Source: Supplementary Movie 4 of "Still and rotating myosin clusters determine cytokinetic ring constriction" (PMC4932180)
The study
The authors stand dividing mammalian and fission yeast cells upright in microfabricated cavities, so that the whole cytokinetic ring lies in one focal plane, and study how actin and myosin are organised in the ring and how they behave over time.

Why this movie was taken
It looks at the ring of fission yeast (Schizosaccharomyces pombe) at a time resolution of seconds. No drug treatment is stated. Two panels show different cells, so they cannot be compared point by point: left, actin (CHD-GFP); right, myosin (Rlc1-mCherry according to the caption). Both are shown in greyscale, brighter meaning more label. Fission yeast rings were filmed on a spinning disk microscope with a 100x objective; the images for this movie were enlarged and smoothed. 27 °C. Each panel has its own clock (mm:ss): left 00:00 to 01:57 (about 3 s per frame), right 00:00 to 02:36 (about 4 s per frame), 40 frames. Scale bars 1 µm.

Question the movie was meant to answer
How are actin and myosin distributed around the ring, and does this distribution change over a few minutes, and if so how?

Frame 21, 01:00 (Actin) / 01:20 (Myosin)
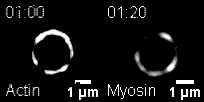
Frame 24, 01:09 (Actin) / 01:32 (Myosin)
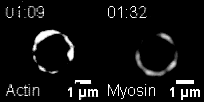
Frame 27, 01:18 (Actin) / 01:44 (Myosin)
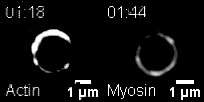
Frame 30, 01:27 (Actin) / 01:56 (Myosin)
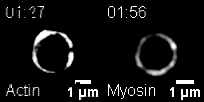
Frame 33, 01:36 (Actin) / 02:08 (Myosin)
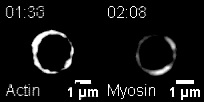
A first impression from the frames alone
Actin at free ends bulges or hooks toward the ring interior, once just before the cluster disappears. Seen: the right cluster is roughly twice as wide radially as the usual band at 66-69 s, shows a pointed projection toward the ring centre at 75 s (roughly half a micron wide in total), and is gone from that place at 78 s. At 93 s the end of another arc nearby bends inward as a small knob. The notes describe only motion along the circumference. Inference: a tensed bundle may peel off the membrane where its anchoring fails, and be expelled or disassembled. An actin cable or patch joining the ring from the cytoplasm is an alternative.

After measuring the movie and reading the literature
An actin spot shifts inward, then vanishes
In one dividing yeast cell, one bright actin spot on the division ring shifted about a tenth of a micrometre toward the cell's middle over 12 seconds and then disappeared for a few seconds; an ordinary endocytic actin patch is the likeliest explanation, but what the spot is and why it moved were not tested.

What decides the meaning of this event could not be tested: there is no patch marker, membrane marker, myosin channel, z-stack or unclipped frame for this cell. The one movie in which it could repeat, Movie 9 under latrunculin, shows 4 inward and 2 outward drifts among 234 tracked actin spots, no convincing bias. The claim kept is therefore narrow: 1 event in 1 cell.

The actin ring is about 2.3 µm across and so heavily clipped that it appears as white arcs on black. A compact cluster sits on its right side from 63 to 75 s. Its centre of intensity goes from 19.1 to 17.3 px from the ring centre, about 0.10 µm inward in 12 s. At 75 s it points into the lumen, its inner edge 0.22-0.28 µm inside the usual position. In the next frame the sector is empty, the only such sudden loss on this ring; it refills over the following 6 s. At 93 s a second arc end bends inward but is not lost. Of 216 arc ends these two alone exceed 1.5 px, both inward, while ends as a class do not bend inward.

Several measurements weaken this. The spot first widened outward too, at 66-69 s, and the same sector lay at 17.95 px at 90 s without vanishing, so only the 75 s frame stands out. Inner-edge excursions as large occur on the thick left arc. Images were pixel-doubled and smoothed, and the movement is about one camera pixel. A simple simulation argues that clipping of an on-ring spot cannot alone give the 75 s shape.

The likeliest reading, at about 45%, is an endocytic actin patch. CHD-GFP labels F-actin generally; non-ring spots surround the ring in Movie 3; patches form around the ring and furrow and in fission yeast brighten before moving inward on a 200 nm scale. Against it, Movie 3 patches lie mainly outside the ring. Ordinary cluster turnover, with a published lifetime of 16.4 s, plus display effects is nearly as likely. Peeling of a tensed bundle is possible but poorly supported; the paper's own detached segment persists for minutes.

In what I read and opened, including Fig. 3g, the source paper does not mention inward projections, and its kymographs discard radial position; Figs 1, 4, 5 and 6 were not opened. If the spot is a patch, nothing here is new in kind.

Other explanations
1) Ordinary cluster turnover plus clipping and smoothing exaggerating a sub-resolution wobble (about 35%).
For: clipped at both ends, doubled and smoothed; published actin-cluster lifetime 16.4 s; excursions as large at frames 28, 34, 35; both edges widened at 66-69 s; signal below the black point would read as loss.
Against: in a simple model with assumed widths, a brighter spot centred on the ring gives a centroid shift of 0.11 px or less, whereas a 0.1 µm displacement gives -0.7 to -1.4 px. Clipping of an on-ring spot alone does not give the 75 s shape. Noise, and real sub-resolution motion of an ordinary cluster, remain possible.

2) A tensed bundle peeling off where its anchoring fails (the first reader's inference; about 12%).
For: 2 inward ends against 0 outward; Movie 8 shows a detached myosin segment with fluctuating ends (text).
Against: that segment persists for minutes, this one is lost in one frame; only 1 of the 2 inward ends is followed by loss; ends on average do not bend inward (+0.10 px); I saw no retraction of neighbouring arcs (by eye, not measured); the authors argue that the ring is not contractile after rupture. Tension and anchoring were not measured.

3) An actin cable or patch arriving from the cytoplasm or another plane (about 8%).
For: single plane.
Against: the blob is on the ring line first; nothing is seen approaching in the lumen, but black clipping would hide a faint object.

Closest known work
NEAREST: PMC4833314 (opened in part). Endocytic patches (Fim1) assemble around the ring during maturation and constriction, more at the furrow rim. Same: actin-patch events at the division site. Differs: fimbrin marker, middle-plane view, no end-on radial tracking.

PMC6908435 (opened in part): fission yeast patches brighten and then move inward, with invagination of about 200 nm before scission. Differs: not at the ring.

PMC4489101 (opened in part): loss of Pxl1/Bgs1 anchoring makes rings slide, fragment or form strands. Relevant to the peeling rival; mutants, Rlc1 label; no inward hook in wild type in the passages read.

PMC10047812 (opened in part): Mto1 lies about 130 nm inside the Myp2 ring; no actin hooks.

PMC6977972 (abstract opening only): patch actin lifetime about 20 s.

LEFT AS NEW: only one end-on example of an actin spot shifting into the ring lumen before loss. If it is a patch, nothing new in kind.

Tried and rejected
- Global focus loss or splice at 78 s: rejected; panel signal fell about 10% and the frame difference is ordinary (11.4; range 6.6-15.4).
- Clipping of a brighter on-ring spot as sole cause of the 75 s shape: not supported by the simulation, a simple model with assumed widths.
- Rule that free ends bend inward: rejected (216 ends, mean +0.10 px).
- Slide to the 45-degree lobe at 78 s: unlikely; about 40 degrees in 3 s is roughly 16 µm/min against about 3 µm/min published.
- Repeat in Movie 9: the 5 px excursion at frame 18 was thickening of an arc on the radial profile. A spot at frames 1-9 that looked as if it moved inward shifted about 0.5-0.75 px before fading; a later -1.54 px point was at background level.
- Movie 9 mean drift of -0.12 px (SEM 0.03) is formally inward but tiny and not corrected for drift of the ring centre, which moved in y from 33.4 to 32.75 between frames 31 and 61; not counted as support.
- Lumen-spot detector returned nothing but was not validated on a visible case; not used.
- First circle fit was intensity-biased; replaced.

